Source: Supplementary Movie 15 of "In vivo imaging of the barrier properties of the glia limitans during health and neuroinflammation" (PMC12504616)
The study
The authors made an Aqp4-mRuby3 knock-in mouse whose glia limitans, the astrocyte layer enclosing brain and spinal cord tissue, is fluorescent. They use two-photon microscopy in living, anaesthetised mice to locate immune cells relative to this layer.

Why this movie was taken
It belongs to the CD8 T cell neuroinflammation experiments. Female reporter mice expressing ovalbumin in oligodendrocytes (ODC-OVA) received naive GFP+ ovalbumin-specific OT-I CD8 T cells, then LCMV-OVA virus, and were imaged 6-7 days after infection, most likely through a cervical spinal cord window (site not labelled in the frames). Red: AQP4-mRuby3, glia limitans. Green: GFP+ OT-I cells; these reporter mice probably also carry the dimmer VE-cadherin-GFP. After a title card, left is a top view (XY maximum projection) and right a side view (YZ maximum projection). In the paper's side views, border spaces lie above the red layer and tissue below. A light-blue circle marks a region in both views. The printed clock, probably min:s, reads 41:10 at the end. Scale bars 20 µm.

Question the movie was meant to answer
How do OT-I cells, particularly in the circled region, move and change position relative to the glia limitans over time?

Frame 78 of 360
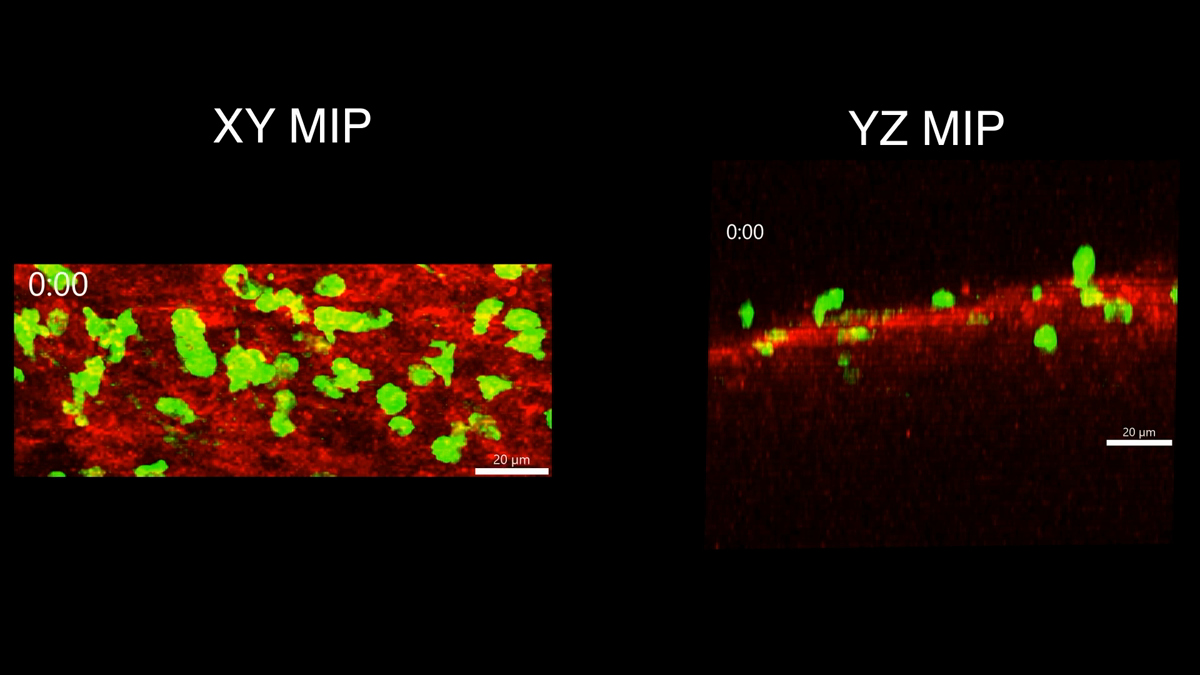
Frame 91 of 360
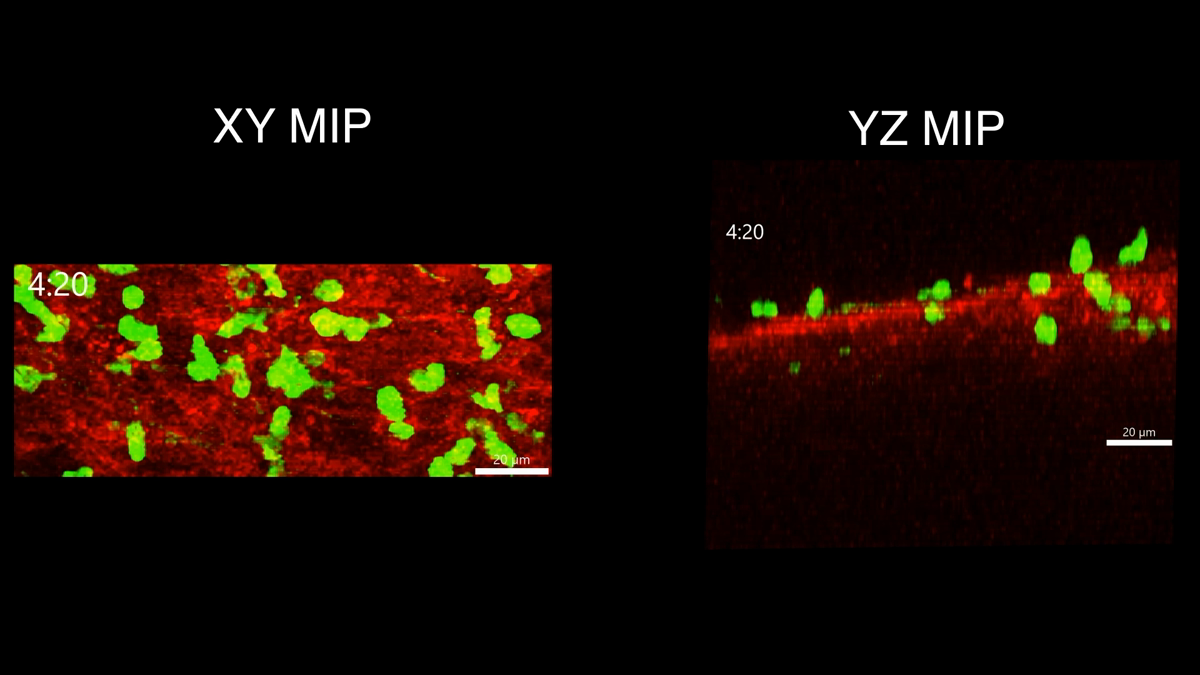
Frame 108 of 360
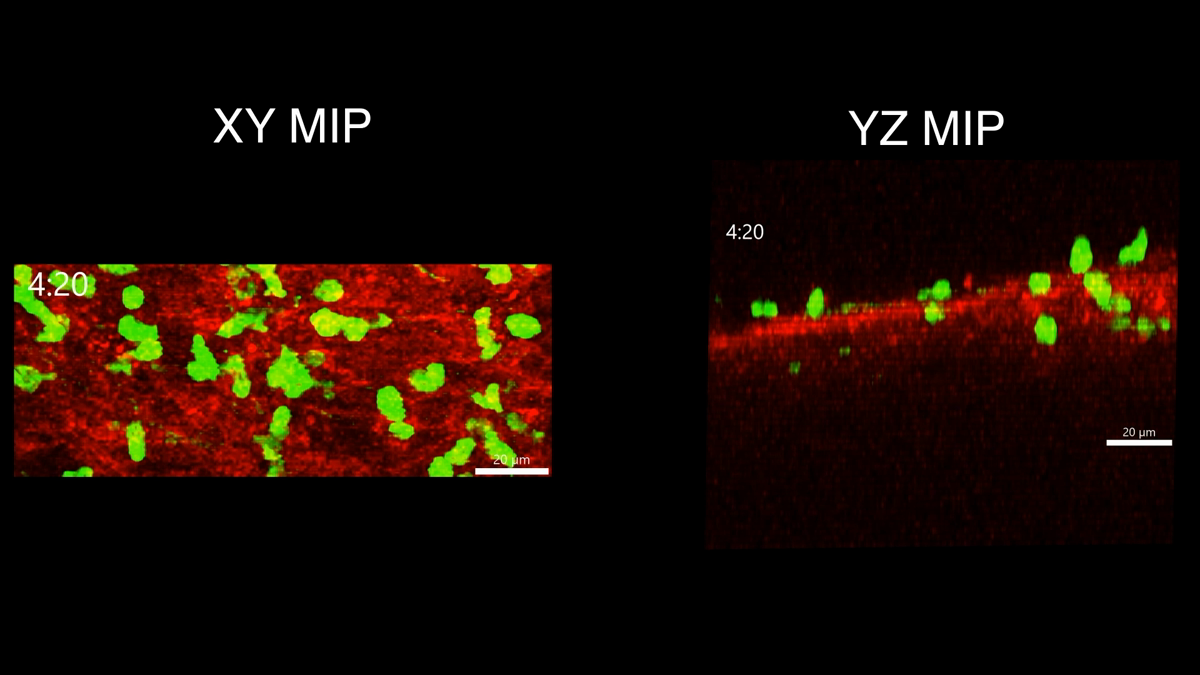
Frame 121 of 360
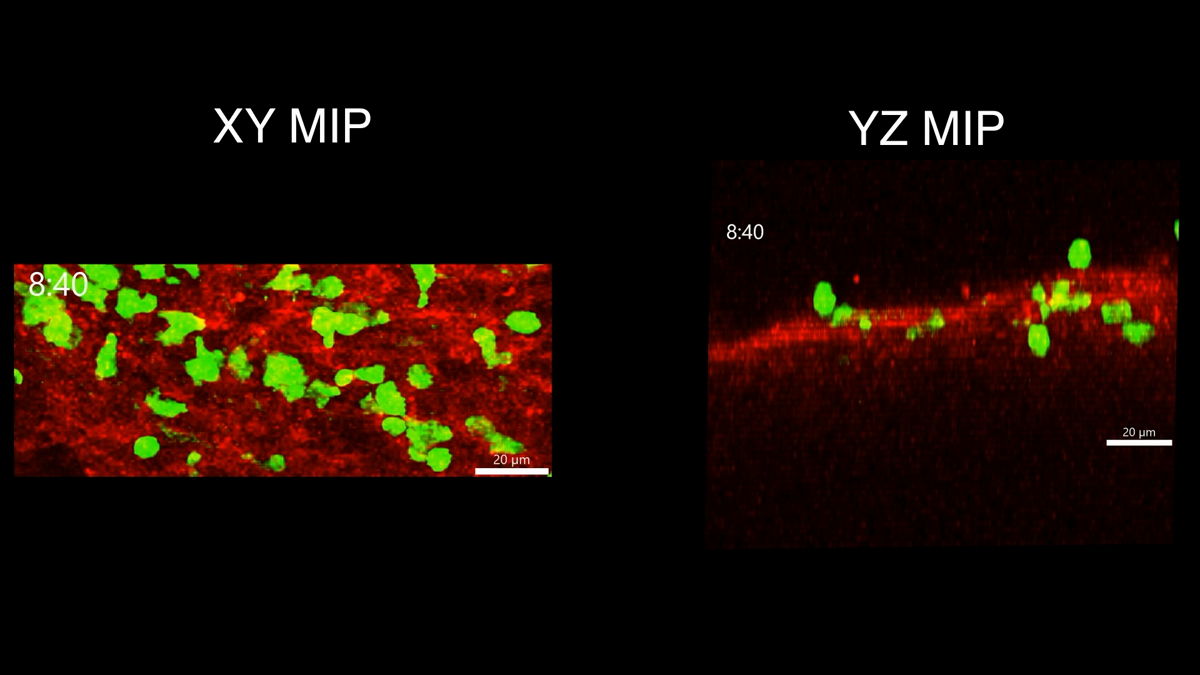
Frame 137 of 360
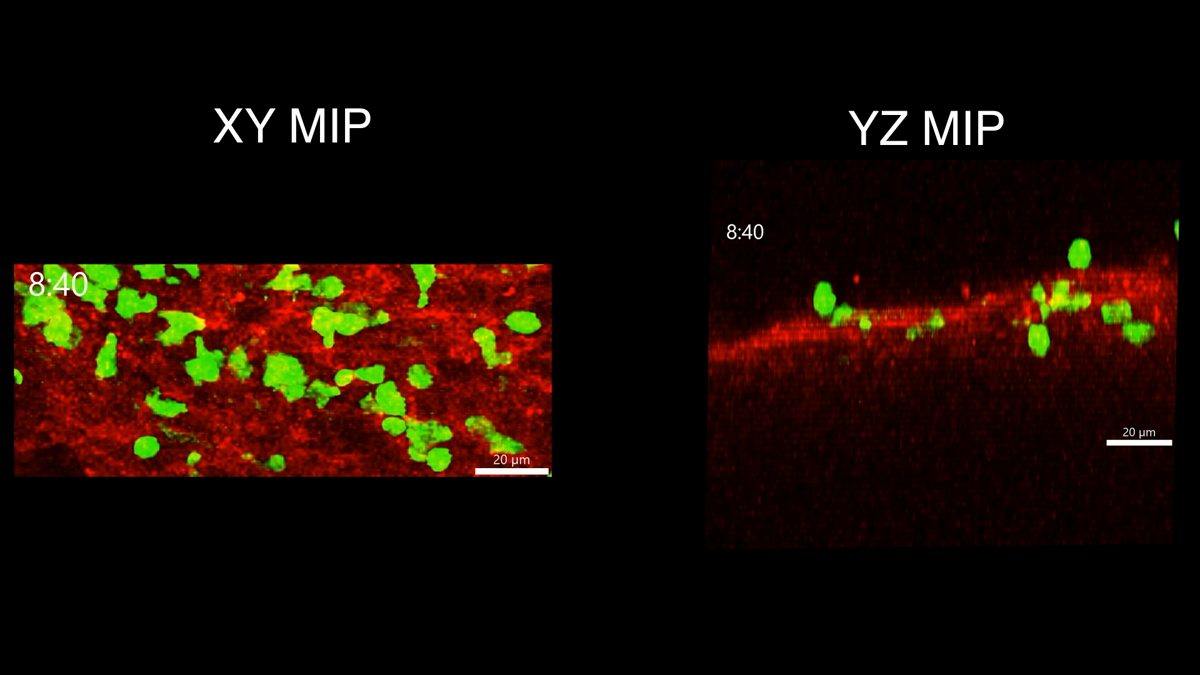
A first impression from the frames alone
Two OT-I cells stay stacked on opposite faces of the glia limitans for 41 minutes. Seen: both GFP bodies hold their depth relative to the AQP4-mRuby3 sheet in every volume, about 14 µm apart, while neighbours turn over. Known: T cells can stop on antigen-bearing cells or through adhesion. Inference: their near alignment along the sheet could be chance. It could also reflect one local stop signal acting on both sides, such as an antigen-presenting cell spanning or flanking a vessel entry. One or both may be a resident or dying GFP+ cell rather than a T cell. The projection hides their separation across the imaged strip.

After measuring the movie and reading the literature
Two stalled T cells lie close across border
In one inflamed mouse spinal cord, two green immune cells, one within the upper part of the astrocyte border layer and one about 14 µm deeper just under it, stayed put as neighbours in all 20 images over 41 minutes, but a few stalled cells would lie this close by chance fairly often.

One pair of green cells in this movie stays together as near neighbours for the whole recording, but the title's 'opposite faces' is too strong. Measured against a band fitted along the sheet, the upper cell's centre is above the AQP4 layer's upper edge in 0 of 20 volumes. It sits in the upper part of the band, while the deep cell lies under the lower edge in 19 of 20. The same test places 66 of 191 green blobs above the edge, so it can see border cells. A cruder band agreed for the upper cell and put the deep one below the edge in only 13 of 20. Blur and sheet tilt widen the band, so the upper cell's compartment is undecided.

The rest holds. The movie has 20 distinct volumes, and both bodies have cores present in 20 of 20, with drift taken from the red channel alone. The side view is a slab of the lower strip sharing the top view's long axis, so the cells can be found in the top view as a large oval and a small body beside it, measured separately in 19 volumes. They lie 7.5 ± 0.7 µm apart laterally, 13.7 ± 1.2 µm in depth and 15.8 ± 1.1 µm in 3D, and move by about 0.5 µm after drift. This answers the first reader's doubt that the projection might hide a large separation.

Whether one signal holds both cells is untested. That needs labelled antigen-presenting cells and vessels, MHC blockade or mice without ovalbumin, and CD8 and death stains; none exists here. What can be tested is chance. Six sizeable spots, the pair included, are occupied in 20 of 20 volumes. Six to eight stalled cells give an opposite-side pair this close in 14-23% of fields if placed at random, or 10-18% using real positions with this pair removed. The pair is no more coupled than distant stalled cells. Against chance, stacked pairs exceed a scramble, 1.7 against 0.9 per volume, but that is this pair recounted.

Movie 14 shows further long-lived spots but their depths could not be assigned; Movie 13 is too short. So 0 of 2 movies repeat the pair.

The paper already reports slowed OT-I cells above and below the layer and ascribes this to antigen. Its predecessor reports slowing on both sides of the pia, and cerebral malaria work shows CD8 arrest on antigen-presenting cells. New here is only the measured geometry of one pair. Two independently stalled neighbours are the likeliest reading (about 60%); a shared stop site is possible (about 20%), and neither body is proven a live CD8 T cell.

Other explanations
1) One local stop site holding both (APC, vessel entry, damaged layer): about 20%. For: true 3D closeness, chance roughly 0.07-0.23. Against: 1 pair in 1 movie, no extra coupling, upper cell inside the band rather than on its outer face in 20 of 20, no label. 
2) One or both not live OT-I cells (debris, dying or resident GFP+ cell): about 15%. For: compact, immobile, small deep body (top area about 210-440 px, partly hidden). Against: as bright as other OT-I cells in a display-scaled movie. No marker decides it. 
3) One straddling cell or optical ghost: about 3%. Against: dark gap in side view, two outlines in top view, different x and y. 
4) Identity swaps between samples: about 2%; position held for 20 volumes, not formally excluded.

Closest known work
Nearest: PMC12504616 (opened, source): same stalled OT-I cells on both sides; no pairing. 
PMC10511632 (opened in passages): same ODC-OVA/OT-I spinal cord model; slower crawling above and below the pia in neuroinflammation. Differs: landmark is pia; no pairs in the passages read. 
PMC4643016 (opened in passages): CD8 arrest with long cognate contacts on CX3CR1+ cells in cerebral malaria; shows the proposed stop mechanism, but not two cells across the glia limitans. 
PMC8899531 (listed in a check, not opened): astrocyte JAM-A and T cell entry. 
Left as new: only the measured 3D position and 41-min persistence of this one pair.

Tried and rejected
Projection coincidence across the strip: rejected, adjacent in top view. Upper cell shrinking early: rejected, slab clipping (r = 0.91). Persistence being an artefact of correcting drift on the pair itself: rejected, same with red-only drift. Random draw that included the pair (13%): replaced by draws without it. Field-wide excess of stacked pairs: recount of one pair. Co-movement as linkage: not above far cells. Movie 14 face assignment and circle-position measurement: failed, not used.

